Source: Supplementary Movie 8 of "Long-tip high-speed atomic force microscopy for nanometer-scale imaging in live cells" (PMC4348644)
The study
The authors grow a very long (~3 µm), thin (5-8 nm apex radius or diameter) carbon tip on a soft cantilever so that a high-speed atomic force microscope (AFM) can scan live mammalian cells in tapping mode without the cantilever hitting them. They test it on COS-7 cells, HeLa cells and rat hippocampal neurons.

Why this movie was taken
It applies the method to live neurons. Hippocampal neurons from newborn rats, cultured at low density on a layer of glia, were filmed at 9 days in vitro (DIV), with no drug or ligand mentioned. The neuron expresses mEGFP, used only to find the scan area by fluorescence; no fluorescence is shown here. The single panel is an AFM topography image of an area containing a dendrite. The colour scale is not described; in such maps brighter normally means higher. The printed clock runs from 0 to 1425 s over 286 frames, so about 5 s per frame. Scale bar 1 µm (field about 5 µm wide).

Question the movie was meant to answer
Does the surface shape of a dendrite and its surroundings change over seconds to minutes, and if so, how and where?

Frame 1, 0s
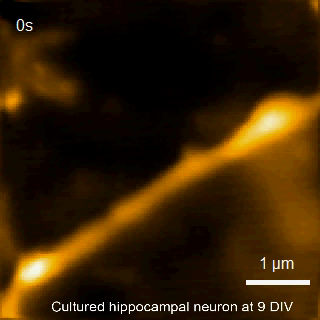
This young hippocampal neuron is still building its arbor. At 9 DIV, dendrites in such cultures generally carry many motile filopodia and few mature spines. A microtubule core supports the shaft and serves as the track for mitochondria and vesicles, while cortical actin under the membrane polymerises and turns over to push out filopodia and thin sheets, with myosin and membrane retrieval helping to pull them back. The AFM tip feels only the outer surface, so it reports height, not which molecules lie beneath, and the experiment asks where that surface remodels over seconds to minutes.

At the start, a slender process, roughly half a micrometre wide, crosses the field between two taller swellings about 4 µm apart. Each swelling probably holds bulky cargo such as a mitochondrion or endosomes, although a process crossing over or contacting the shaft could also raise the surface. The shaft bears a small shoulder midway, possibly a filopodial stub. Beside one swelling, a low, broad sheet spreads along the substrate, which could be a lamellipodium from this dendrite or a neighbouring cell's edge. More low patches and a small knob lie apart from the shaft, and their owner is unknown. One frame cannot show which parts are moving; the thin, low margins are the likeliest candidates.

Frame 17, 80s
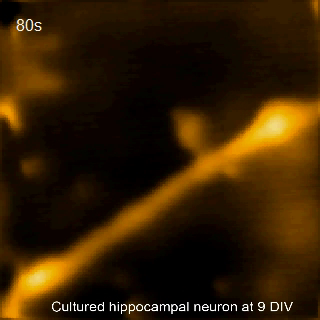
The dendrite has put out a filopodium and is already pulling it back. The shoulder I noted on the shaft supports the stub reading, because the protrusion rises there: about 0.6 µm long at 15 s, 1.5 µm at 40 s and 1.7 µm at 55 s, then down to about 0.8 µm by 80 s. Both phases average near 2 µm/min, a pace compatible with actin polymerising at the tip and then being overtaken by rearward flow and disassembly. The tip curls at full reach, and the shortening filopodium ends as a rounded head, probably membrane and cytoplasm gathering as the core withdraws. That head need not be a spine. A tip lifting off the substrate could account for some of the apparent shortening.

As it withdraws, a small bump appears on the opposite side of the shaft by 70 s, possibly a new protrusion. Inside the shaft, a small bead stands out between the swellings at about 15–35 s and fades by 60 s, and both swellings become lower, so cytoplasm or cargo may be redistributing within the process. The shaft and swellings otherwise shift by little more than 0.1 µm, as expected with a microtubule core, while the separate low patches change shape.

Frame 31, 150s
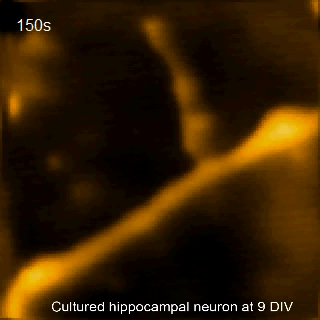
The dendrite reverses the retraction and sends the same filopodium out farther than before. The withdrawn remnant was evidently still competent to grow: its rounded head broadens at 90 s and forks by 105 s. One prong then elongates at about 2 µm/min, taking the protrusion from about 0.8 to 2.3 µm by 140 s, and it has barely advanced by 150 s. This suggests that actin polymerisation resumed at the head and again outpaced rearward flow, perhaps from filaments left there. The other prong stays a short stub through 125 s and is gone by 140 s, either retracted or absorbed into the stalk. The fork could reflect two actin foci competing for monomer or membrane, but topography cannot show that.

By 150 s the stalk bulges near its base, on the side opposite the lost prong, possibly the start of another branch. The bump across the shaft disappeared by 105 s, so it did not become a lasting protrusion. The shaft keeps its course, but a bead rises again at 125–140 s where the earlier one stood, then fades. A repeat at one place suggests a preferred stopping site for cargo, or a locally stretchable stretch of shaft.

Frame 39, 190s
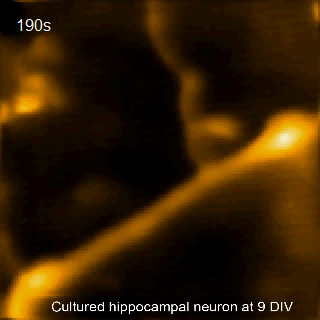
The filopodium now branches: the bulge near its base has grown into a side prong, as suspected. The bulge rounds up by 155 s, points outward along the stalk at 165 s, then swings toward the nearby swelling by 175 s. It ends about 0.7 µm long, its tip advancing sideways at roughly 0.6 µm/min, slower than the main filopodium's earlier growth. New actin assembly at the base, probably Arp2/3- or formin-driven, could push it out, and its swing suggests that it is weakly attached to the substrate. A low web remains between prong and shaft, perhaps a small actin sheet from which the prong arose.

The parent filopodium keeps extending, more slowly and with a pause, and leaves the field by 190 s. Its stalk kinks as it goes, possibly from compression or uneven adhesion. The swelling beside the prong becomes taller from 185 s, perhaps as cargo shifts or cytoplasm gathers. Among the separate structures, one small knob disappears by 170 s, while the patch at the field's edge rises and spreads inward.

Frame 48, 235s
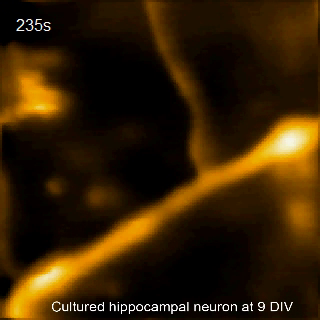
The filopodium withdraws its side prong and straightens, so that branch was short-lived. The prong shortens to a rounded bead by 200 s, lies against the stalk at 210 s and is gone by 220 s. Its tip pulls in at roughly 1 µm/min or more, faster than it grew, probably as actin disassembly and membrane retrieval outpace assembly. The parent stalk also shifts toward the lost prong and loses its kink. It may have fused sideways with the prong, or been pulled taut by an attached tip beyond the field.

Inside the shaft, material appears to leave the far swelling in a rush. Both swellings grow taller from 190 s; the far one, at the other end of the shaft, peaks near 220 s and then lowers. Between 230 and 235 s, a single frame interval, about 1.4 µm of the adjoining shaft thickens. Such a fast spread, at least 0.2 µm/s, fits motor-driven cargo on microtubules, since mitochondria in hippocampal dendrites average about 0.4–0.6 µm/s (PMC5400476), although a pulse of cytoplasm would look similar.

Away from the shaft, a new knob rises at 210 s and is shrinking by 235 s, while another rises in the low sheet beside the opposite swelling.

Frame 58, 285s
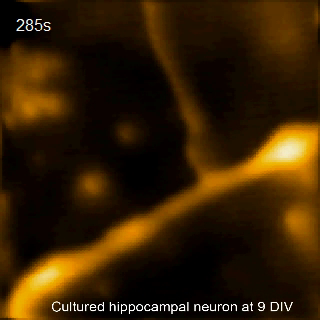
The filopodium now holds its reach instead of cycling. It still runs beyond the field after 50 s, with no new branch, so assembly and rearward flow may be nearly balanced, or its unseen tip may have attached. By 285 s its lower stalk bends again, so any pull from that tip is not keeping it straight.

In the shaft, the thickened stretch beside the far swelling gathers by 245 s into a distinct bead about 1.5 µm from that swelling, with thinner shaft between them. The bead then stays put and lowers slightly, fitting cargo that moved in and paused, although a local gathering of cytoplasm would look similar.

Away from the shaft, the small knob is gone by 245 s while another appears and lasts, and its neighbour rises and becomes compact by 275 s. The edge patch collapses from a tall ridge to a low, lobed surface. This is probably actin-driven ruffling, perhaps in underlying glia.

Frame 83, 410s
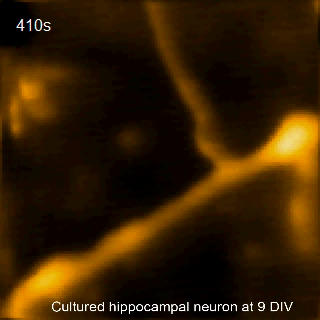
The filopodium keeps its long reach while material streams down its stalk toward the dendrite. From about 355 s a series of bulges and kinks travels inward one after another. The clearest starts near the field margin at about 355 s and nears the base by about 400 s, and the sharp kink seen midway at 380–390 s reaches the base by 410 s. Their speed is roughly 2–2.5 µm/min. Rearward actin flow, membrane and cytoplasm carried with it, or a buckling, twisting core could all produce such travelling bends; filopodia in other cells coil as their actin shaft twists (PMC8960877). With the tip out of view, this inward traffic implies that actin or membrane was still being added or drawn in beyond the field.

The filopodium's attachment also slides about 0.3 µm along the shaft toward the nearby swelling, mostly after 370 s, while the shaft bead moves far less, so scan drift alone does not explain it. Lateral tension from an attached tip, or actin and membrane rearranging at the base, could drag the junction.

A nub beside the bead is visible from 320 to about 375 s and gone by 390 s, another failed protrusion. The bead stays near its place but lengthens and flattens, so its contents may be spreading.

Away from the shaft, the compact knob collapses by 305 s while its neighbour persists, lower. The edge patch breaks into changing ridges and shrinks, and the knob beside the near swelling flattens, then returns elongated, consistent with continued ruffling.

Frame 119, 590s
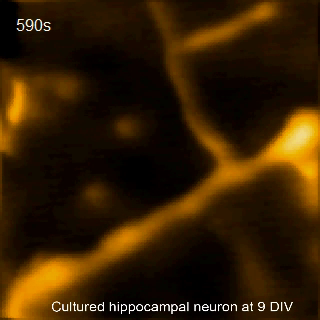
The filopodium becomes a branching stalk: it sends out side branches in turn while its trunk still runs beyond the field. Branching fits the known make-up of dendritic filopodia, which contain Arp2/3-branched actin of mixed polarity plus myosin II rather than one parallel bundle (PMC9998662). The trunk becomes lumpy by 470 s, then a branch shoots out about 0.8 µm above its base. It lengthens by about 1 µm between 475 and 490 s, near 4 µm/min, and reaches roughly 1.3–1.4 µm by 500 s, so local actin assembly was probably fast. Its tip comes to lie alongside an isolated knob, but the branch shortens slowly after 515 s and then collapses from about 1.25 to 0.4 µm between 555 and 570 s. It is gone by 590 s, so any contact did not hold it.

Higher up, a stub at 500 s disappears, and another branch appears on the opposite side by 530 s. It averages about 2 µm/min, spurts between 555 and 565 s, runs past the field's edge at more than 1.8 µm by 570 s, and has pulled back to about 1.6 µm by 590 s. Its spurt coincides with the lower branch's collapse, as competition for actin or membrane would predict, but one coincidence cannot show a link.

The shaft and its bead hold their course. A low ridge emerges beside the shaft, perhaps a thin process or sheet margin. The edge patch swells by 470 s, then collapses to a narrow ridge, as in earlier ruffling.

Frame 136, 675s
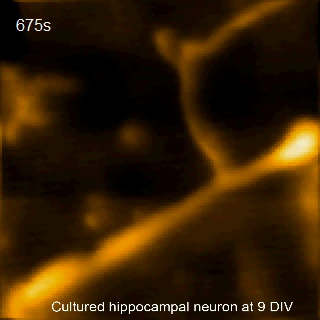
The filopodium switches its leading arm: the original trunk tip withdraws while the upper side branch becomes the longer arm. The trunk tip comes back into the field by 630 s and shortens from about 0.75 to 0.5 µm beyond the fork by 675 s (roughly 0.4 µm/min), ending rounded. The branch recovers from its brief pull-back, grows past about 1.8 µm and leaves the field again. Growth and withdrawal overlap, so monomer or membrane may be shifting between arms, although each tip could be regulated independently. The trunk tip's return argues against a durable attachment there. The lower stalk loses its bends and forms a smooth bow, perhaps as forces at the fork rebalance.

Beside the near swelling, a raised arm shrinks to a knob by 605 s and merges into a low sheet by 620 s, consistent with ruffle collapse. The shaft bead stays in place but stretches to about 1 µm, consistent with spreading cargo or cytoplasm. A nub beside it rises at 605–620 s without becoming a filopodium. The edge patch collapses from a ridge into broad lobes.

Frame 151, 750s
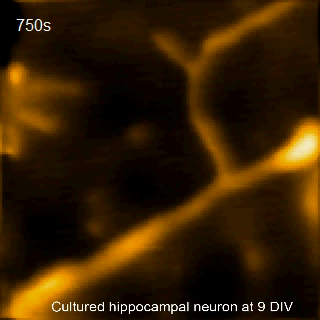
The filopodium's fork shifts toward the shaft while both arms persist. Most of the shift occurs by 700 s. The stalk shortens slightly, and the former trunk tip, now the short arm, goes from about 0.5 to 0.75 µm although its end barely moves. So its retraction has halted, and the gain may reflect a moving fork more than tip growth. Rearward actin flow could carry the branch point inward, or two bundled cores could be unzipping.

A swelling marks the fork at 700–710 s. Another appears on the long arm at 710 s and lies nearer the fork by 750 s. If it is the same bulge, it travelled at about 1 µm/min, a pace that fits rearward flow of actin and membrane.

The shaft bead spreads further, and its boundary with the adjoining swelling softens. Away from the shaft, the edge patch resolves into finger-like ridges and raises a compact knob by 740 s, consistent with continued ruffling. The low ridge below the shaft condenses into a knob, while the neighbouring sheet recedes.

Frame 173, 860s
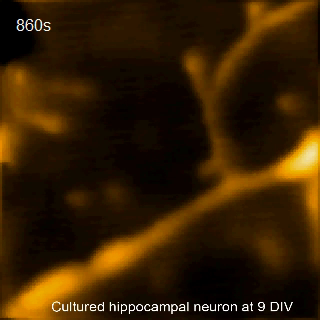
The filopodium starts another side branch and largely withdraws it while its fork is drawn toward the shaft. A bulge on the lower stalk at 770 s drops inward by about 0.25 µm and sprouts a prong of about 0.5 µm by 785 s (near 2 µm/min). This suggests that a clump of actin carried by rearward flow seeded new assembly. The prong reaches about 0.7 µm at 790 s, and by 795 s it has curled down to the shaft, closing a small loop that lasts until about 840 s. By 860 s it is a stub, so the contact, if real, did not hold it.

The fork stays put until 805 s, then moves in about 0.5 µm in two steps as its arms close to a narrow V, which favours flow or zippering of two actin cores. A bulge on the long arm also travels inward at roughly 1.3 µm/min or more, and a second, more distal fork enters the field by 840 s, supporting general inward transport.

The shaft bead compacts and shifts about 0.3 µm toward the far swelling by 850 s, probably as cargo moves again. Away from the shaft, knobs continue to appear and fade.

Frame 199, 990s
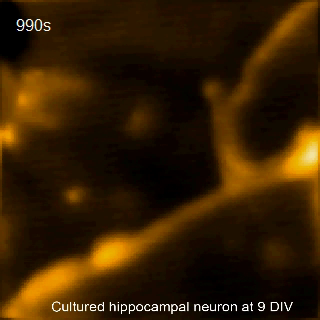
The filopodium takes back its short arm, draws distal material inward, and then starts a new branch. The basal stub is gone by 880 s. The short arm shrinks from about 0.6 to 0.3 µm by 905 s and vanishes by 925 s, retracted or zippered into the stalk.

Meanwhile a bulge on the long arm and the distal fork give way to a lumpy swelling with a gap inside, perhaps a curled-back branch or a coiling actin core. If its lower lump is the same one seen nearer the shaft at 925 s, it travelled at about 1.7 µm/min, supporting rearward flow. By 945 s the lumps have smoothed out and the stalk is thicker, as if their actin and membrane had spread into it. A corner on the bend at 970 s becomes a round-headed prong by 990 s, probably nucleated from that material, while a web widens at the base toward the near swelling.

The shaft bead becomes taller and more compact, with little net movement, so its contents may have regathered. Separate knobs still come and go.

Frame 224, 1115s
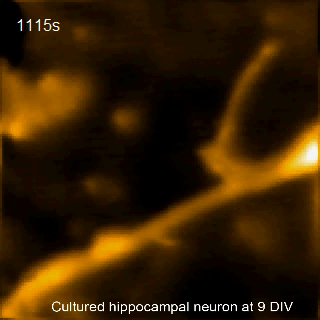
The filopodium is now being drawn back into the dendrite, after spending most of the movie extended. The round-headed prong from the last note shrinks to a corner by 1010 s, so that branch failed too. The corner then moves inward about 0.7 µm by 1115 s, fastest after 1075 s. The distal tip is back inside the field by 1075 s and withdraws about 0.4 µm by 1095 s (near 1.2 µm/min), then more slowly. Between 1075 and 1095 s the tip and corner retreat by similar amounts, suggesting that rearward flow pulls the whole actin core inward while its base is dismantled or absorbed. The returning tip also argues against lasting attachment. Material probably collects at the base, where the junction stays broad and a pointed prong emerges by 1115 s.

Across the shaft, beside the bead, a thin protrusion of about 0.4 µm appears between 1095 and 1115 s, probably a new filopodium. The bead becomes lower and longer without travelling far. The edge patch consolidates and changes its lobes, while one separate knob disappears by 1050 s and another persists.

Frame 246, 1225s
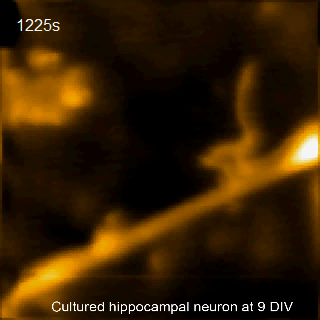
The dendrite is turning the filopodium's base into a broad, branched platform while the distal stalk retreats slowly. The tip withdraws about 0.3 µm by 1150 s, then barely moves, so the earlier retraction has nearly stalled. The pointed basal prong reaches about 0.5 µm at 1150 s and then shortens. A second corner rises on the stalk above it by 1190 s and is nearer the base by 1205 s, fitting rearward flow delivering actin to that site. By 1225 s the two lie around a small gap, perhaps fused or webbed together, and the lower stalk has kinked about 0.4 µm toward the near swelling, as if the base had rearranged beneath it.

The thin protrusion beside the bead is gone by 1125 s. As it vanishes, a nub stands across the shaft at nearly the same place from 1120 s to about 1165 s, so the protrusion may have swung over the shaft or a second one may have sprouted; neither lasts. A separate knob, present by 1170 s, gives way to a wedge on the bead at 1205 s and a nub at 1225 s. It may have joined the dendrite, or the bead may have sprouted independently. The bead itself compacts. The edge patch flattens, then raises two knobs by 1225 s, consistent with continued ruffling.

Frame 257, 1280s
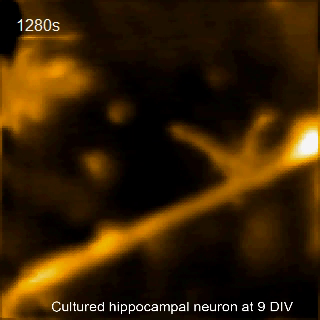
The dendrite reallocates growth at the rebuilt base: the basal prong becomes a new leading filopodium while the old stalk is drawn in. The gap between basal branches closes, and the prong, nearly static until 1250 s, then advances about 0.6 µm by 1270 s (near 1.8 µm/min) while swinging away from the shaft. It slows at about 1.1 µm long. The old stalk resumes retracting first, losing about 0.5 µm by 1250 s and then shortening more slowly. A side bump appears on it at 1245 s, and its end stays forked at 1250–1260 s before folding into a hook. By 1280 s the platform has resolved into a V, with a short spur persisting across the shaft from it. Retraction preceding growth fits actin or membrane being recycled through the shared base, though independent tip control remains possible.

The nub on the bead is gone by 1245 s. A separate knob that appears at 1230 s, while the nub is still there, persists and drifts outward; another rises by 1280 s. The edge patch raises a tall ridge by 1245 s, which collapses by 1260 s into a sheet with fingerlike margins, another ruffling cycle.

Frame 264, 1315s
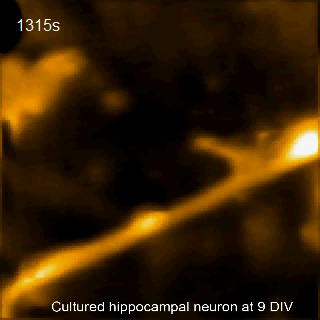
The dendrite's shaft bead suddenly jumps along the shaft toward the filopodium's base. After holding its place through 1300 s, it starts to move by 1305 s (about 0.2 µm), covers about 0.5 µm by the next frame at 1310 s while stretching along the shaft and leaving the old site slim, then compacts by 1315 s. In all it travels about 0.8 µm in 15 s. This long pause and quick run, peaking near 0.1 µm/s, favour motor-driven cargo on microtubules, possibly a mitochondrion or endosome, over slow cytoplasmic spreading. The bead earlier crept toward the far swelling, so the transport may be bidirectional; a pulse of cytoplasm remains possible.

Both arms of the filopodium now withdraw, so the handover of growth to the basal prong did not last. The prong loses about 0.3 µm by 1290 s, then nearly stalls. The old stalk curls, then collapses to a tiny nub by 1310–1315 s, leaving a broad web that probably holds recovered actin and membrane.

Away from the shaft, one knob fades and another dims and recovers. The edge patch's fingers separate, then merge into a rounded lobe, consistent with continued ruffling.

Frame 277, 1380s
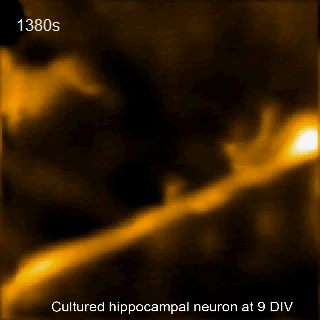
The dendrite's shaft bead makes a second, faster run toward the filopodium's base and divides. Between 1315 and 1320 s, a single frame interval, its leading part moves about 1 µm and stops just short of the base, so it travels at 0.2 µm/s or more. A lasting thickening stays where the bead stood at 1315 s, so some contents remained behind. Such speed fits motor-driven cargo on microtubules. The stop could reflect a physical barrier: in hippocampal dendrites, microtubule-free actin patches, some at spine bases, stall lysosomes (PMC6669925). Whether this filopodium's base holds such a patch is unknown.

The basal prong loses about 0.35 µm by 1335 s, then persists as a stub. A new prong rises from the web at the old stalk's nub, falters around 1350 s, and reaches roughly 0.5 µm by 1370 s, perhaps reusing recovered actin and membrane. At 1370–1375 s it encloses a small gap against the near swelling, which opens again by 1380 s. A second protrusion appears by 1335 s on the shaft behind the halted bead. It reaches 0.3–0.4 µm, and its base shifts toward the bead. Cargo arrival could favour local assembly, but one coincidence cannot show that. The bead itself slips back about 0.5 µm at 1355 s and returns in the next frame.

The edge patch extends a thin finger by 1350 s, which then bends toward the fading separate knob, consistent with continued ruffling.

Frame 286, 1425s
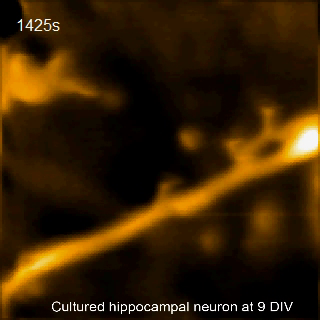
The dendrite remodels the web at the filopodium's base into a loop again. The newest prong lengthens slightly until about 1395 s, and then its tip holds while its root moves away from the shaft and its free stalk shortens. By 1410 s a gap is closed off in the web once more, and this time it persists and widens, leaving a narrow bridge from the prong's root to the near swelling. Actin and membrane were probably cleared from the middle and kept along the margins, though neighbouring branches could have fused. The older stub persists.

The shaft bead reverses, creeping about 0.35 µm toward the far swelling by 1395 s, then pausing. This supports bidirectional cargo transport. The protrusion beside it slides about 0.15 µm the same way, while the stub stays put, arguing against drift.

A separate knob rises from about 1390 s, and the edge patch lengthens its finger toward or into a low knob.

Across the movie, the shaft stays straight and wanders sideways by up to about 0.5 µm, partly returning by the end; scan drift may account for much of that. Its protrusions and contents remodel within seconds to minutes; none clearly becomes a stable spine.

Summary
A microtubule core probably holds this dendrite's shaft in place and carries cargo, while cortical actin and membrane drive its protrusions; height maps show neither directly. The shaft stays straight for 1425 s, with a slow sideways wander of up to about 0.5 µm that may be largely drift. One filopodium grows to about 1.7 µm by 55 s, shrinks, regrows from its rounded remnant and leaves the field by 190 s. From about 355 s, bulges and kinks travel down its stalk toward the base, and between 470 and 990 s it sprouts side branches, most of which fail within minutes. From about 1075 s the filopodium withdraws. Its base broadens into a branched platform, sends out a new prong at 1250–1270 s, and ends as a loop with short stubs. Inside the shaft, a bead forms by 240–245 s, just after about 1.4 µm of shaft beside the far swelling thickens within one frame. It stays nearly in place apart from a small shift near 850 s, makes two quick runs at about 1305–1320 s, leaving some material behind, and then creeps back. Separate patches, of unknown cellular origin, ruffle throughout.

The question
The surface does change over seconds to minutes, and the movie shows this clearly. The filopodium and its base change most: 0 and 235 s show a shoulder becoming a long filopodium, 750 s a fork, 1225 s a branched platform, and 1425 s a loop with stubs. The surroundings change too, as the edge patch switches between ridges, lobes and fingers. The shaft's course is stable, but its local thickness varies as the bead moves. The mechanism is answered only partly, because topography cannot identify actin, microtubules or cargo. There is no unscanned control, so the tip's influence on thin protrusions cannot be excluded; in the paper's 13 DIV movie, however, a thin process keeps its place through 510 s of scanning, so scanning alone need not remodel such structures.

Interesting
First, bulges and forks travel down the filopodium at roughly 1–2.5 µm/min, most clearly at 355–410 s, and a prong sprouts where one arrives (770–785 s). I am confident of the inward movement, less so of its cause. Net actin flow measured in dendritic spines is only about 0.14 µm/min (PMC2771285), and dendritic filopodia contain branched, mixed-polarity actin with myosin II (PMC9998662), so these bulges would need much faster flow, or are contractile, buckling or membrane waves. Imaging LifeAct or actin speckles alongside AFM, with Arp2/3, formin or myosin II inhibitors, would test this and the seeding of branches.

Second, the shaft bead pauses for minutes, runs at about 0.1 to at least 0.2 µm/s, stops just short of the filopodium's base and then reverses; a protrusion appears behind its second stop (1335 s). The frame interval limits the speed estimate, and mitochondria in hippocampal dendrites average about 0.4–0.6 µm/s (PMC5400476), so motor-driven cargo is likely. Actin patches that stall lysosomes in dendrites (PMC6669925) could explain the stop; a causal link to the protrusion is speculative. Mitochondrial and endosomal markers, low-dose nocodazole and many more events would test this.

Third, branches sometimes trade growth: one collapses from about 1.25 to 0.4 µm at 555–570 s while another spurts, and the old stalk starts retracting before the basal prong grows (1225–1270 s). This could mean that branches share actin or membrane. Confidence is low, since the last two later shorten together. Correlating arm lengths across many filopodia, and photoactivating actin in one arm, could test it.

